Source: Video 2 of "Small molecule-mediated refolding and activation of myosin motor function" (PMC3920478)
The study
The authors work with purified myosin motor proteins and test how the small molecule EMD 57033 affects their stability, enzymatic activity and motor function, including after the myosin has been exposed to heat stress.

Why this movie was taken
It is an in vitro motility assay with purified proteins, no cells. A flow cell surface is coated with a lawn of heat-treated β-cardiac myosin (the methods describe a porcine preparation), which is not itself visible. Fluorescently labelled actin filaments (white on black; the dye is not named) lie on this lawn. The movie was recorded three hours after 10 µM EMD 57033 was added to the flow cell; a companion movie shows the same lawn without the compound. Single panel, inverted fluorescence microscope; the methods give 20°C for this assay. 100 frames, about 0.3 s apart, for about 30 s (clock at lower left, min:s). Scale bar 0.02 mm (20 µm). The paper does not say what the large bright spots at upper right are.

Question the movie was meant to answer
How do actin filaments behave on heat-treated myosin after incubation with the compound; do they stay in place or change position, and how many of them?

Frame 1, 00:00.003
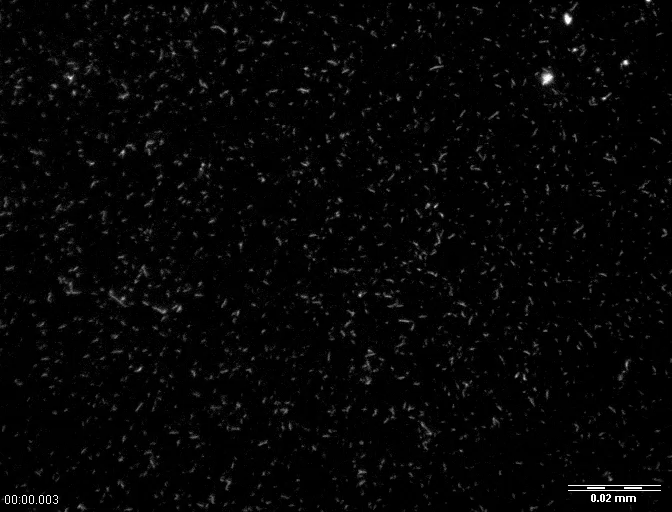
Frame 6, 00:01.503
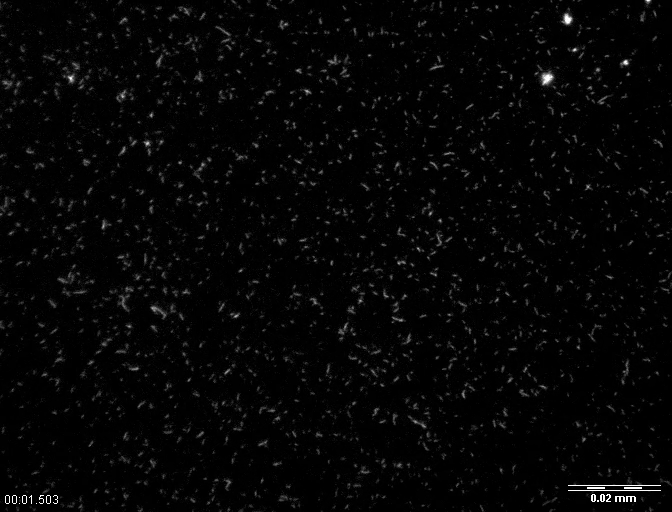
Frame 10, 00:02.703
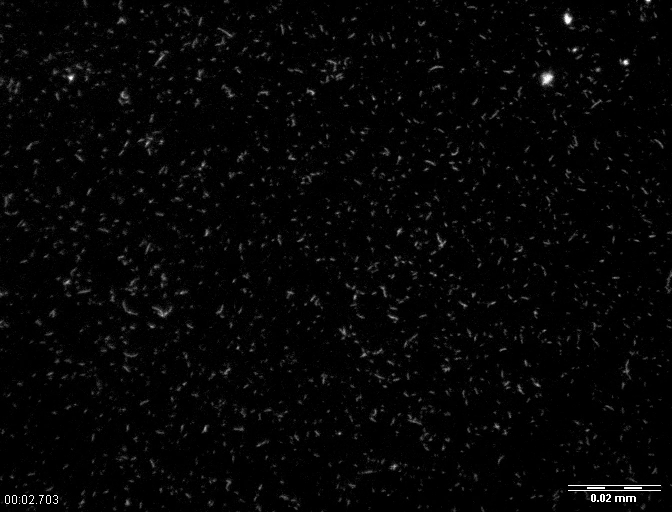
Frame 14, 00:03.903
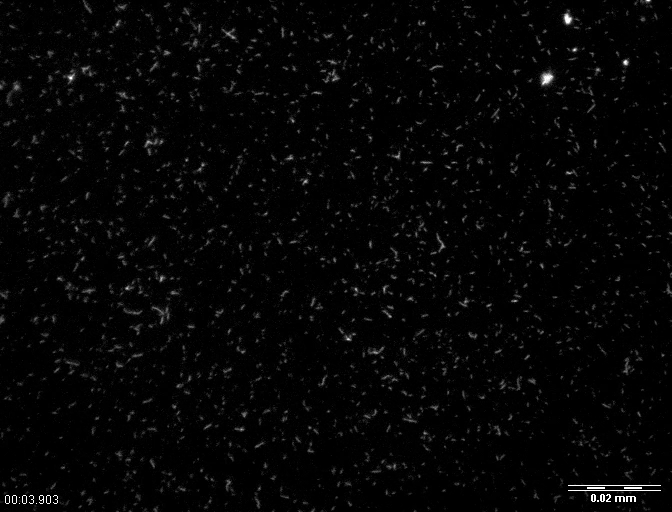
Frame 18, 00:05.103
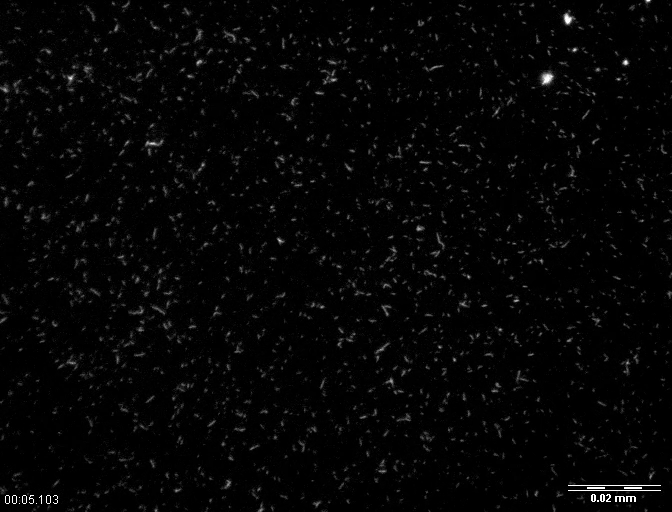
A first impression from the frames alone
Most actin glides, without fading, on a myosin lawn that had been heat-treated. Seen: about four in five followed filaments shift by more than 0.3 µm in 1.5 s, mostly along their own axis and in mixed directions, while the bright spots stay fixed. The typical advance stays near 1 µm per 1.5 s from start to end. In the companion movie about 95-97% of followed filaments stay put. Established: sustained gliding needs many heads that complete the ATP cycle and few that hold without releasing. Inference: EMD 57033 either restored unfolded or non-cycling heads, or activated surviving heads enough to overpower the damaged ones. These are different mechanisms, and gliding alone cannot separate them.

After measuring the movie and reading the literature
Drug-treated, heat-damaged myosin moves actin again
In one movie about four in five tracked actin steps show filaments gliding on heat-damaged heart myosin three hours after a drug is added, whereas almost none move in the one companion movie without it; this is the source paper's own headline result.

Actin filaments laid on working myosin glide; on damaged myosin they stay held. The first reader said that most filaments glide on a heated cardiac myosin lawn three hours after EMD 57033 is added, and almost none without it. The pixels bear this out, in one movie of each kind. With the drug, 8108 of 9829 tracked 1.5 s windows shift by more than 0.3 µm, with a median advance of 1.16 µm that hardly changes from start to end. Directions are even around the circle, which rules out drift, and 1479 of 1739 clean moving windows follow the filament's own axis. Without the drug 92-96% of windows stay put, and 0 of 1087 tracks are directed runs, against 942 of 1879 with it. Frame correlation, which needs no tracking, agrees: 0.26 against 0.97 after ten frames. Shuffled frames abolish directed runs, and synthetic filaments return their true speed and motile fraction.

Some measurements cut the other way. A looser test finds 15 of 756 slowly creeping tracks in the untreated movie. Axis alignment over all movers is no higher with drug than without, so only the cleaner subset counts. The dye does fade by about a fifth.

What the movies cannot show is the cause. There is no gliding movie of an untreated lawn held for three hours, no washout and no early time point, so refolding and activation of survivors cannot be separated here, as the reader said. The paper separates them in part by biochemistry: heat-treated myosin regains nucleotide binding and ATPase over one to two hours while the heated control stays flat. That favours recovery plus activation. Yet the drug also restarts load-stalled filaments on unheated myosin slowly, and the paper says, without data, that stressed myosin does not return to the native state on washout.

The finding is the paper's headline, stated in its abstract and video captions and plotted in Fig 4G. It is not new. A small mismatch remains: Fig 4G, read by eye, puts 10 µM at two hours near 0.4 µm/s and 40% motile, while the movie shows about 80% moving at 0.64 to 0.99 µm/s depending on how speed is defined. With one treated movie, preparation, temperature or averaging rule could explain it.

Pauses are often brief: 463 of 1328 paused windows are followed by movement, and 3.6% of 922 longer tracks never move away. This fits a lawn with few permanently holding heads, but does not prove it.

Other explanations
1. Activation of surviving heads only, overpowering the damaged ones (about 12%). For: the drug restarts alpha-actinin-stalled filaments on unheated myosin, also slowly over 2 h (Fig 1G), so slow onset alone does not prove refolding. Against: nucleotide binding recovers in heat-treated protein (Fig 4B, D).
2. Companion not a matched control, e.g. no ATP or an earlier time point (about 5% as the whole explanation). For: its caption states neither ATP nor time; the fixed bright debris is absent; its filaments are longer (1.65 against 1.11 µm). Against: the caption says "same lawn"; a few slow movers (15 of 756) are weak evidence on either side.
3. Spontaneous recovery without drug (about 3%). Against: flat control ATPase in Fig 4F, though that is not gliding and ends at 2 h.
4. Drift, flow, focus or linking artefact (<1%). Against: isotropic directions, fixed debris, scrambled-frame null.

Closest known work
PMC3920478 (source, opened): same result, same movie, reported and plotted. Nothing is left as new in the main finding.
PMC3920479 (eLife Insight, opened): restates it as activation plus refolding.
PMC9737153 (opened, passages): EMD 57033 in porcine myocardium lowers the super-relaxed fraction; different assay, no heat damage; cites the source.
PMC6494787 (opened, passages): removing or blocking dead heads raises the motile fraction; no drug.
PMC5524339 (opened, passages): a mutant with slow product release speeds sliding about two-fold, a rigor-like head does not; no drug, no heat.
PMC11445438 (opened, passages): long-lived assays keep motility over hours; names EMD 57033 as an additive against unfolding, citing the source.
PMC4995457 and PMC7948409 (search results only, not opened): actin breakage by surface myosin, a lead for the shorter filaments.

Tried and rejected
Drift or flow: rejected, directions isotropic. Linking errors: rejected by scrambled frames and synthetic filaments. Decline over the movie: none in motility, only dye bleaching. "Movie faster than the paper's maximum": dropped, because a Gaussian fit gives 0.64 µm/s. Axial alignment over all movers as evidence: dropped, because companion movers score the same, 268 of 351; only the size-stable subset is kept, where the companion has too few to compare (11 of 15). Control fully still: narrowed, 15 of 756 longer tracks creep, and only 75% of 756 stay within 0.5 µm, in part because touching filaments merge and split in the mask and focus dips near frame 67. Fixed pause sites from dead heads: among mobile tracks, 11.8% against 5.4%, but crowding was not excluded, so not claimed. Actin breakage: masks are shorter with drug (1.11 against 1.65 µm), but brightness and overlap differ between the movies, so not shown.

